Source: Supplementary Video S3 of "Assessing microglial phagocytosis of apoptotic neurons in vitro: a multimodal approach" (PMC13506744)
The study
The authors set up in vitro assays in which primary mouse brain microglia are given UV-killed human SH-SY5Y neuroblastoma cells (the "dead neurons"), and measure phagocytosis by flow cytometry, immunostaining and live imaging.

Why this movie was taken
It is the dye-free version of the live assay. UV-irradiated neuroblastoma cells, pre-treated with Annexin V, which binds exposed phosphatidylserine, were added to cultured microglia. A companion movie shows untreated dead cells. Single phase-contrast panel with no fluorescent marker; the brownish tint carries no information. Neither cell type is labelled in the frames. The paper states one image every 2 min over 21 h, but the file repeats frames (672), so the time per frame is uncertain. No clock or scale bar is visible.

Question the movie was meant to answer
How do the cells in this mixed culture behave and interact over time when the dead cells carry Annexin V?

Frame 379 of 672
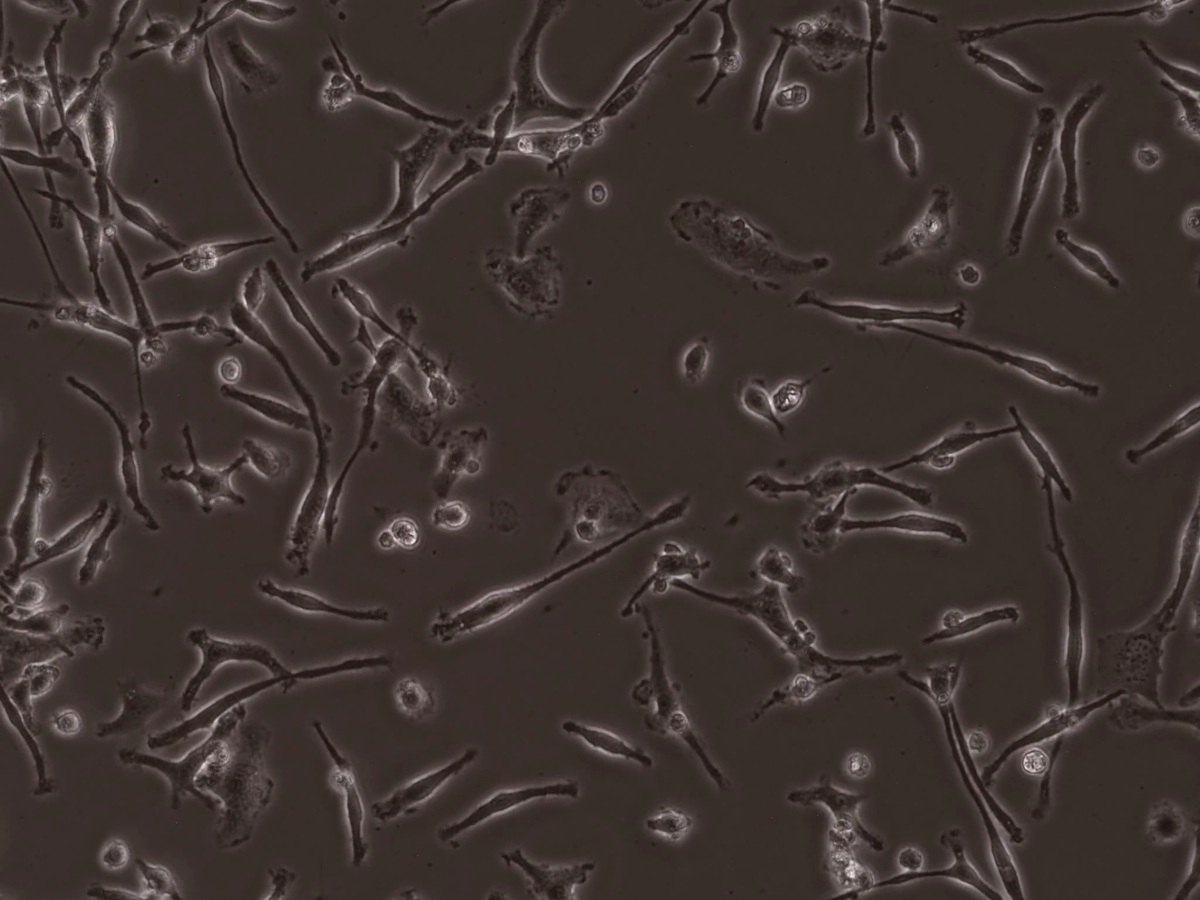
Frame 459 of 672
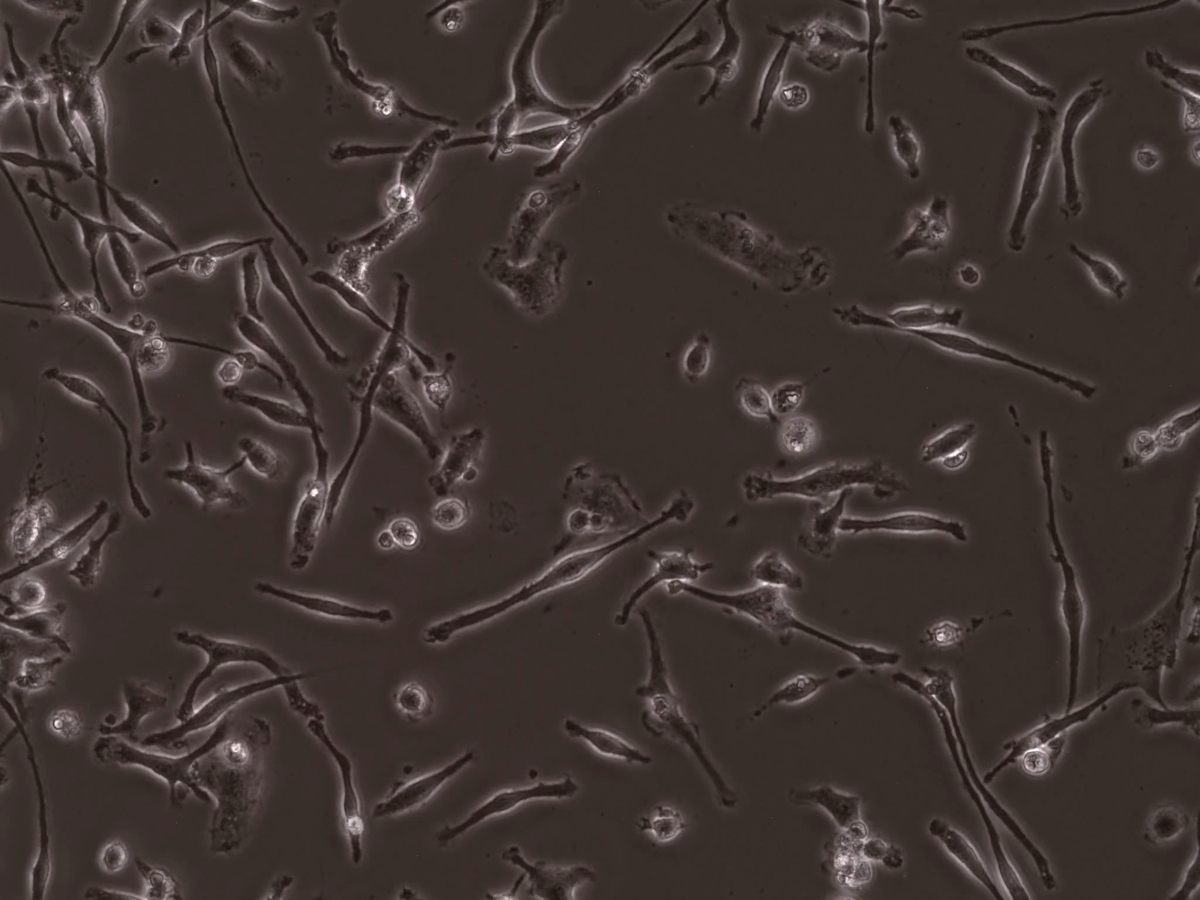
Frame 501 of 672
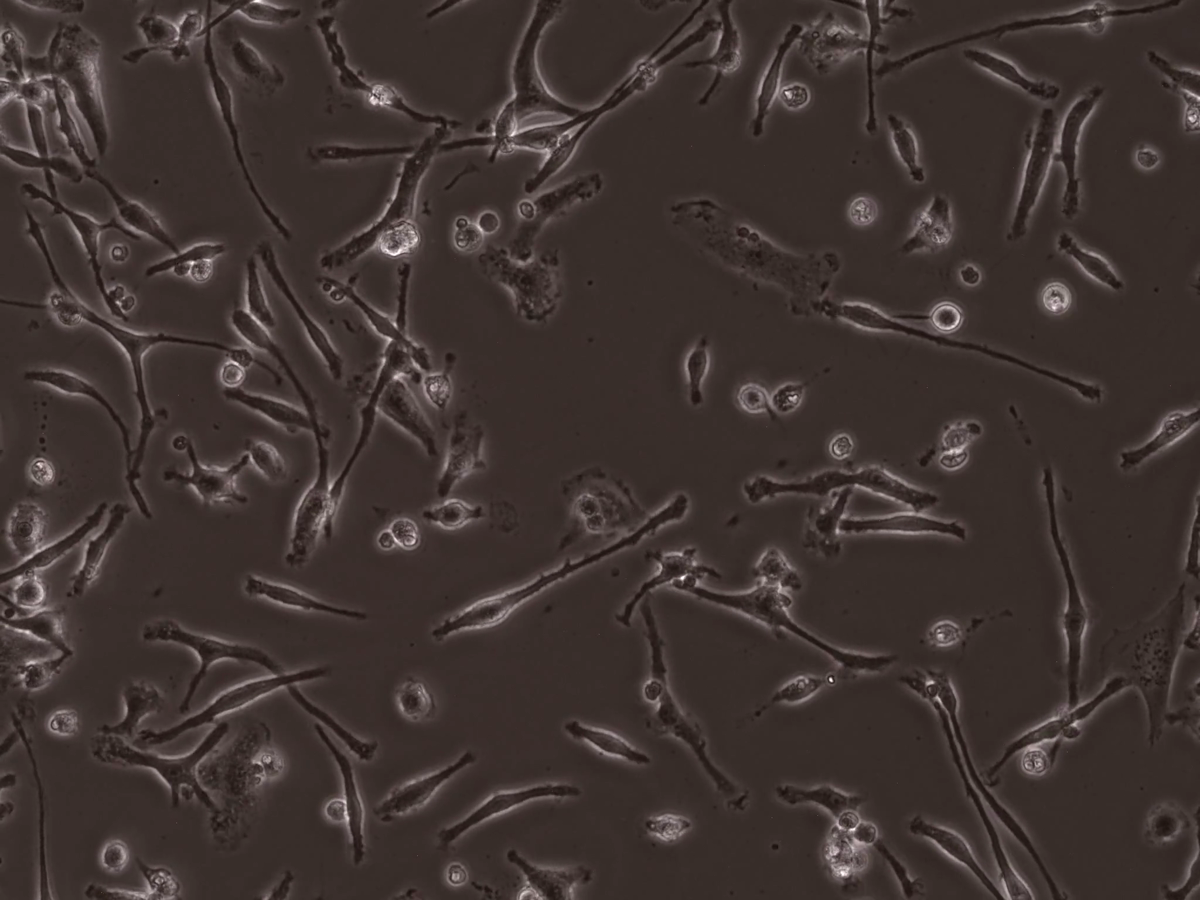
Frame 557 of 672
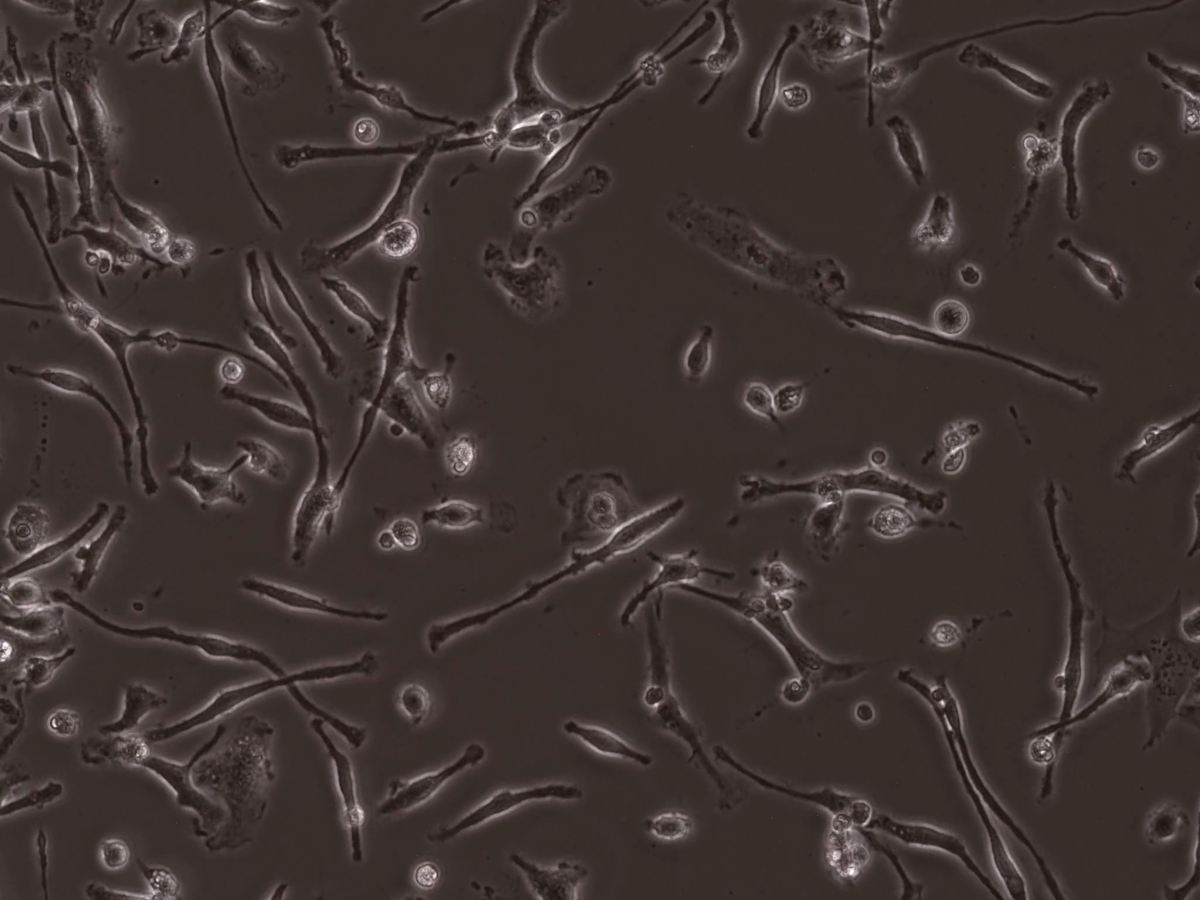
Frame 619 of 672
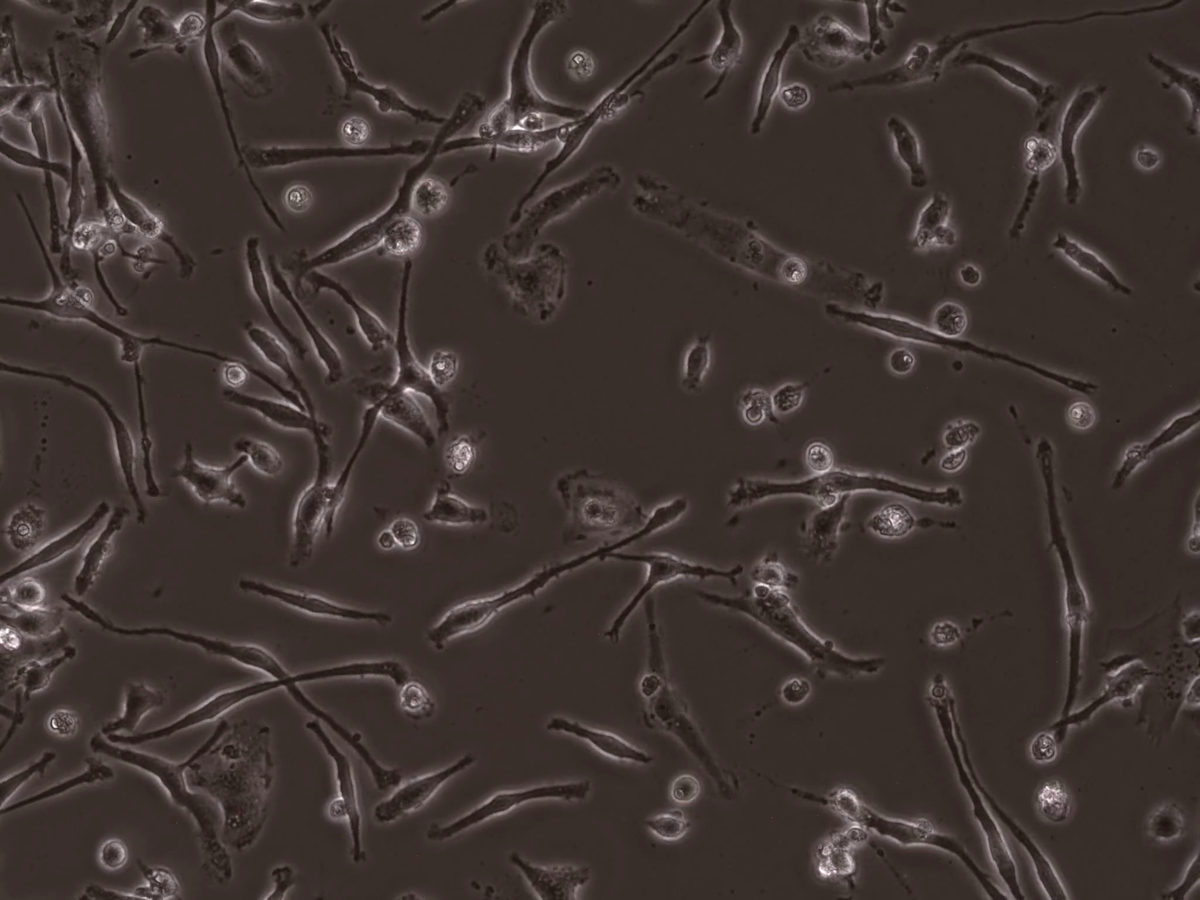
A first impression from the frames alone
Lump taken from a neighbour's cluster is carried out along an arm, then back to the branch point. Seen: the arm contacts the neighbour's cluster, and a granular lump then leaves with the arm. The lump travels outward to about 501, reverses, and moves back to the branch point by about 600, where it stops still countable. A two-way path along one process, after apparent transfer between two cells, is more than passive sticking. Established: in zebrafish, phagosomes formed at branch tips are transported to the soma. Inference: cargo exchange between phagocytes, with a switch from outward to inward transport. A surface-bound lump on flowing membrane, or a local swelling of the arm's own cytoplasm, would look alike.

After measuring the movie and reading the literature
Dead cell changes holder, then is hauled inward
In one event, a dead cell held at the end of one cell (probably a microglia) leaves on the growing arm of its neighbour, moves outward largely with that arm, and is then drawn back along the arm to its base, where it stays visible.

What cannot be answered comes first. This phase-contrast movie does not show whether the corpse was inside or outside a cell, what moved it, or even that both holders are microglia. The article's figure images and most of the supplement were not seen, and no complete search for other cases was made. What follows concerns 1 event.

That event is real. Three corpses sit at the trailing end of a granular cell by frame 179. The arm of a neighbouring branched cell has touched that end since about 75-87. Around 327-335 one corpse separates from the cluster, and by 351-363 it rides the arm growing across the junction. It was therefore not a swelling of the arm.

The two directions are not equivalent. Much of the outward path follows growth of the arm and a shift of the branched cell itself. Only about 29 px of later drift is along the formed arm, and the turn comes at about 480-490. The return is clearer: 107 px inward from 501 to 569, with 91% of 34 steps inward, speeding up towards the end, while the arm stays in place by eye. The corpse stops at the branch point and remains visible at 671. Stage drift is below one pixel.

I favour, modestly, a corpse outside or only partly wrapped. Its 2 siblings came loose when the first holder retracted and were next seen on a third cell's arm, so corpses in this cluster could be held without being eaten. Three observations go the other way: the lump becomes nearly central on the arm, does not roll, and no small bumps were seen flowing inward with it. An internal phagosome, as described in zebrafish microglia, remains a serious rival.

'Taken from a neighbour' is too strong because both cells touched the cluster long before separation. 'Switch of transport' is too strong because outward carriage was largely arm growth.

The paper recognises attached dead cells that do not shrink as not engulfed (Figure 6 caption). The text read mentions neither transfer between cells nor two-way movement. The nearest opened study describes dying cells passed from Muller glia to microglia and between neighbouring Muller cells in zebrafish retina. What is left as new is the combination, once, in culture. With 0 repeats in the limited views of two other movies and two untracked partial parallels here, it is a modest example of known behaviours.

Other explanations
1. Internal phagosome moved inward (about 35%). For: sustained inward run, near-central position late on, stable orientation, halt at the branch point, precedent in zebrafish. Against: loose siblings, no obvious shrinkage by eye. Untested: no pH or outside label.

2. Swelling of the arm's own cytoplasm (under 3%). Against: a distinct body leaves the cluster first.

3. Inward leg only from arm retraction, drift or medium flow (about 7%). Against: drift under 1 px and the arm spans the same ground. The tip was judged by eye, not tracked.

4. No true transfer, because both cells already shared the corpse (about 40%; a separate question that can be combined with the main explanation or rival 1). For: the arm touched the cluster's end from about 75-87. Against: none decisive.

5. Corpse dislodged and recaptured by chance (a variant of how transfer occurred). Possible, given the 2 siblings; this lump itself was not seen free in the frames viewed.

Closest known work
Nearest opened: PMC10820749 (passages). Zebrafish retina; dying cells pass from Muller glia to microglia, with wrestling for targets and lateral passing to neighbours. Same: a corpse changes holder through contact. Differs: in vivo, labelled, mostly another glial pair.

PMC9674339 (passages): zebrafish microglia form phagosomes at branch tips, then transport them to the cell body. Same: inward run along a branch. Differs: confirmed phagosomes, no previous holder described in the passages read.

Abstracts only, not opened: PMC8527836 (alpha-synuclein passed between microglia); PMC5299216 and PMC2518865 (beads and virus particles carried rearward on the cell surface).

What is left as new: the sequence in 1 event in culture, change of holder, carriage outward on a growing arm, then inward return. Each component has a known relative.

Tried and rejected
A fixed-window texture tracker was noisy (it may have been drawn to the nearby round corpse) and was replaced by tracing the arm. A search for small bumps moving inward with the lump showed only scattered dots; this went against the surface-flow reading but had no positive control. The rolling check found no roll, also against a loosely bound corpse but compatible with firm binding. Lateral offset fell close to zero late in the run, against a simple side-hung corpse. Scale from Video_2 failed: the mark is a 'Timepoint' label. Not run, calls exhausted: area of the lump over time, a real tip track, a blind count of similar runs in all three movies, and the remaining supplement.

